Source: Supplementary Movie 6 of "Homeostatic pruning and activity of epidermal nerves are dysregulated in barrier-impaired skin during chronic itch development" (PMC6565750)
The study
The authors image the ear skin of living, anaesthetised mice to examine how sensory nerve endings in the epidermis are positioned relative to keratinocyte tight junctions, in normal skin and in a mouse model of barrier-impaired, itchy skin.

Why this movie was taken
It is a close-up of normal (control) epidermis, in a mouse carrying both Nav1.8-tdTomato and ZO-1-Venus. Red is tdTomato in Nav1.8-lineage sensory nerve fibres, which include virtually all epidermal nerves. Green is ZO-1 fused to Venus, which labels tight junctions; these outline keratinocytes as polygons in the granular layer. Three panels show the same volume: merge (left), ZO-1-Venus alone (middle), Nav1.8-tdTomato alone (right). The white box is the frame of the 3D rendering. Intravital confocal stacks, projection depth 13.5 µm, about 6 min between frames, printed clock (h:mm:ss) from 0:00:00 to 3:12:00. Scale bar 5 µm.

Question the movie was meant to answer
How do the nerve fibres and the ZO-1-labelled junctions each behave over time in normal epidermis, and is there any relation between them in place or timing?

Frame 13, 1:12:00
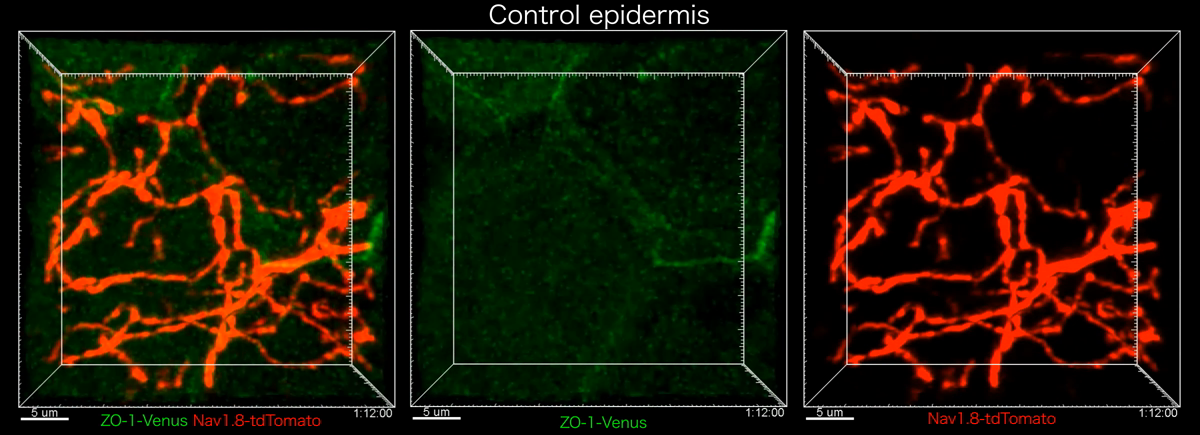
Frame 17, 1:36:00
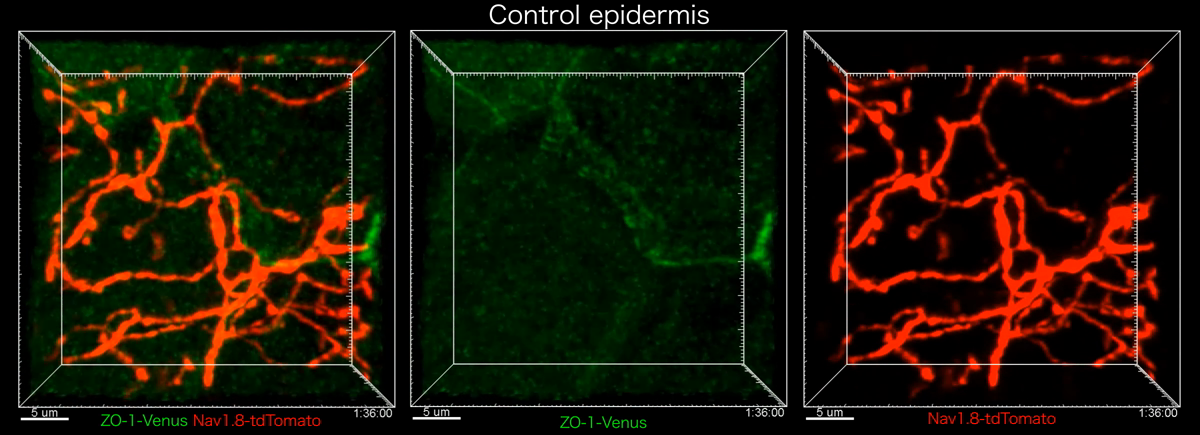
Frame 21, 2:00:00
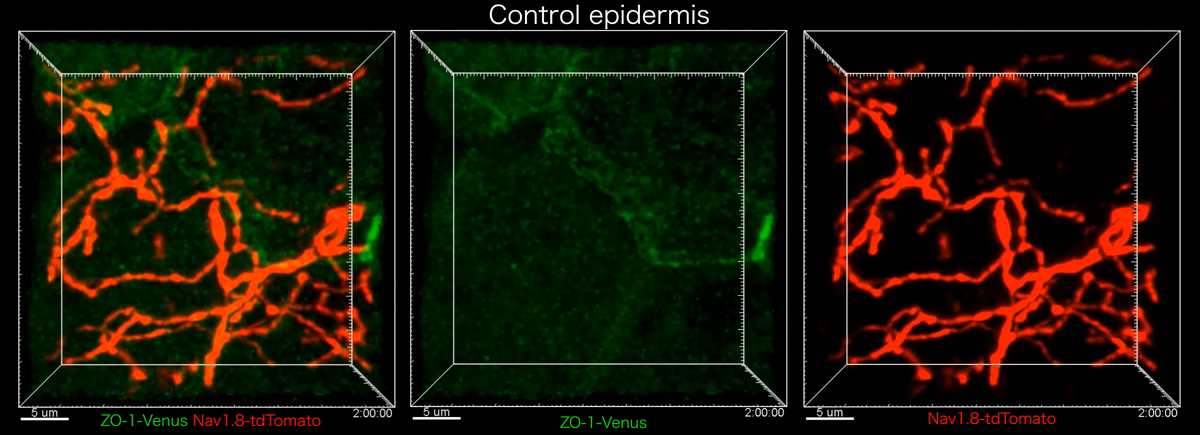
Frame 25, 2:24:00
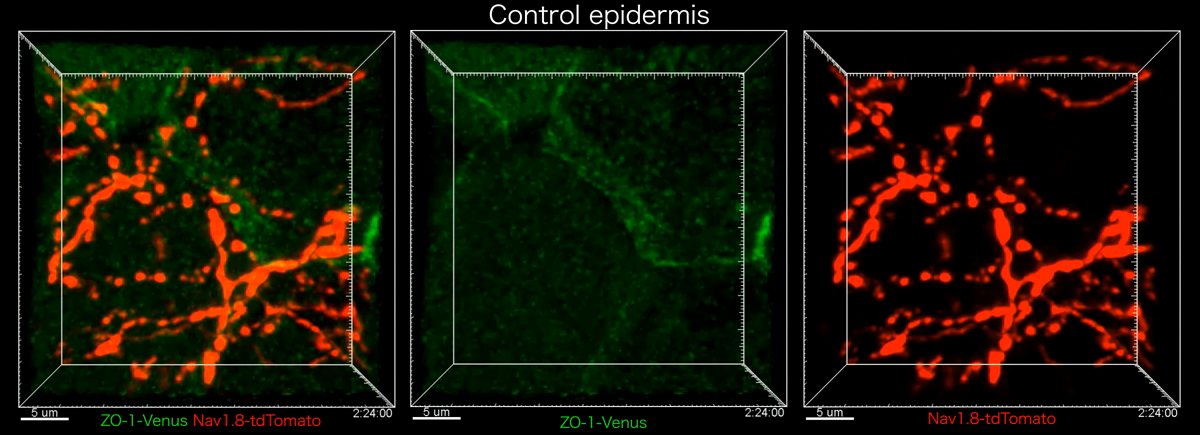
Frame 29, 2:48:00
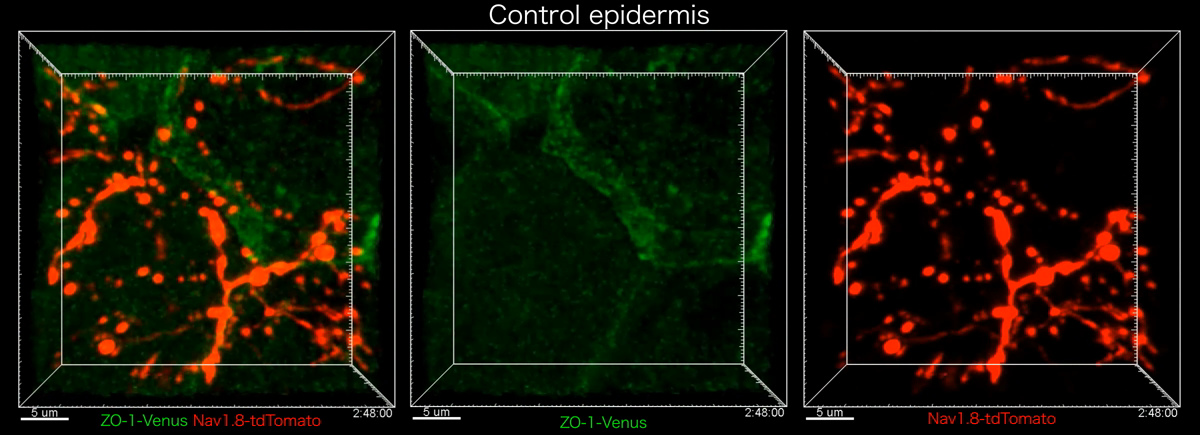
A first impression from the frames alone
Two nerve connections fail about 2 µm apart, where fibres cross the newly forming junction, before the arbor fragments. Frames: the link from the upper loop is interrupted by 1:36, as the second ZO-1 line reaches the three-cell corner. The thick trunk becomes thin near its top from about 1:12 to 1:30, becomes a spindle with a narrow neck, and is separate from the arch by 2:12. Beading is clear only at 2:18 to 2:24. Both breaks lie at one projected crossing of nerve and doubled border. Inference: a forming junction, or the keratinocyte membranes being sealed there, may pinch or prune axons that would otherwise end up above the new seal. The slow necking suggests gradual constriction more than a sudden cut. One field, relative depth unknown.

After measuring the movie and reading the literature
Skin nerves snap where a new seal forms
In one patch of normal mouse ear skin, two nerve connections broke one after the other beside a newly forming seal between skin cells before the cut-off branches fell to pieces, an event the source paper already reports and illustrates.

Three limits come first. This is one field. Depth cannot be measured in the projection. And when I asked whether nerve segments lost before 2:06 lie near the junction lines more than chance, only 1 of 28 did, with about 2.5 expected. That search caught the later fragmentation but missed the trunk gap, so it does not settle the question. The case for the junction therefore rests on the paper's side view and counts.

The event itself is real: 2 of 2 named connections fail before the arbor breaks up. A weak link from the upper loop loses continuity at 1:36 (bottleneck 63 to 15) and never returns. The thick trunk stays joined to the arch until 2:06, apart from a one-frame dip at 1:30, and separates at 2:12 to 2:18 (81, then 30). The largest connected piece of nerve then falls from 0.78 of the red signal at 2:12 to 0.33 at 2:24. Neighbouring fibres were continuous at 2:12, so fading or stage movement does not explain the gaps.

Two details need correcting. The gaps are about 2.7 µm apart. In projection the trunk gap is about 1.4 µm from the new ZO-1 line, while the link gap sits on the old line and 1.3 µm from the new one. The neck drops abruptly at 1:30, partly recovers, holds for about 40 minutes and fails. Slow constriction is neither shown nor excluded.

Junction replacement is known from this reporter mouse. Here the new line becomes distinct at 1:36 to 1:42, about half an hour before the trunk parts. The trunk below survives and the arch beyond dies. That the junction causes the cut is inference.

All of this is the source paper's main result for this movie. The legend names it; the text says fibres are severed at new junctions typically within an hour and offcuts fragment at once. Figure 4a marks the trunk top. Figure 4c shows the new junction lower than the old, with the nerve between them fading by 90 minutes and gone by 144. Figure 4g,h compare control with Spade skin, and Movie 8 agrees in one fibre. The Discussion proposes constriction.

What may remain is timing. Losing the link did not start fragmentation for over 40 minutes; then 3 of 3 prunings drawn by the paper broke up within about 12 minutes. Complete disconnection is one reading, but the left hub was still bridged at 2:18. I score it low.

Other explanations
1. Pruning driven by the nerve, with the junction only marking the place (0.35 as mechanism). For: 3 of 3 prunings drawn by the paper, with different cut sites, are in pieces by about 2:24-2:30. Against: the link fails over 40 min before the rest, at the border. The left-hub notch at frame 23 is not a full break: its bottleneck is still 192, and 162 at frame 24.
2. Chance crossing of a dense arbor with a border (0.15). For: 1 of 28 automatically lost segments is near the lines, no more than chance. Against: that search misses the trunk gap; only 4.4% of skeleton lies as close to the new line as the trunk gap; the paper's control/Spade counts.
3. Focus loss or bleaching (0.05). For: red halves and the link was always faint. Against: neighbours stay connected to 2:12 and true fragmentation follows.
4. Phototoxic or global injury (0.1). For: synchrony. Against: many fibres elsewhere in the wide field stay continuous; tile values are noisy.

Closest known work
PMC6565750 (opened; the source): same event, place, interpretation and suggested constriction. Left over: only the frame-by-frame order and the stepwise neck.
PMC5127639 (passages opened): double-edged ZO-1 polygons and edge-by-edge junction replacement in ZO-1-Venus mouse ear; same junction behaviour, no nerve passage returned.
PMC13555158 (passages opened): nerve endings higher in human sensitive skin, claudin-3 deficiency; cites the source for pruning; biopsies, not live imaging.
PMC7476672 (listing only, not opened): diurnal growth and shedding of corneal sensory axons.

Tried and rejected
- Stage drift or a jump as cause of the gaps: rejected.
- Smooth gradual necking: not supported.
- Both breaks at one crossing of the new line: not so in projection.
- Enrichment of lost segments near the junction: none found (1 of 28), test insensitive to the trunk gap.
- Left hub cut at the same frame as the trunk: not supported by its bottleneck.
- Tile-wise timing in Movie 5: noisy, supporting only.

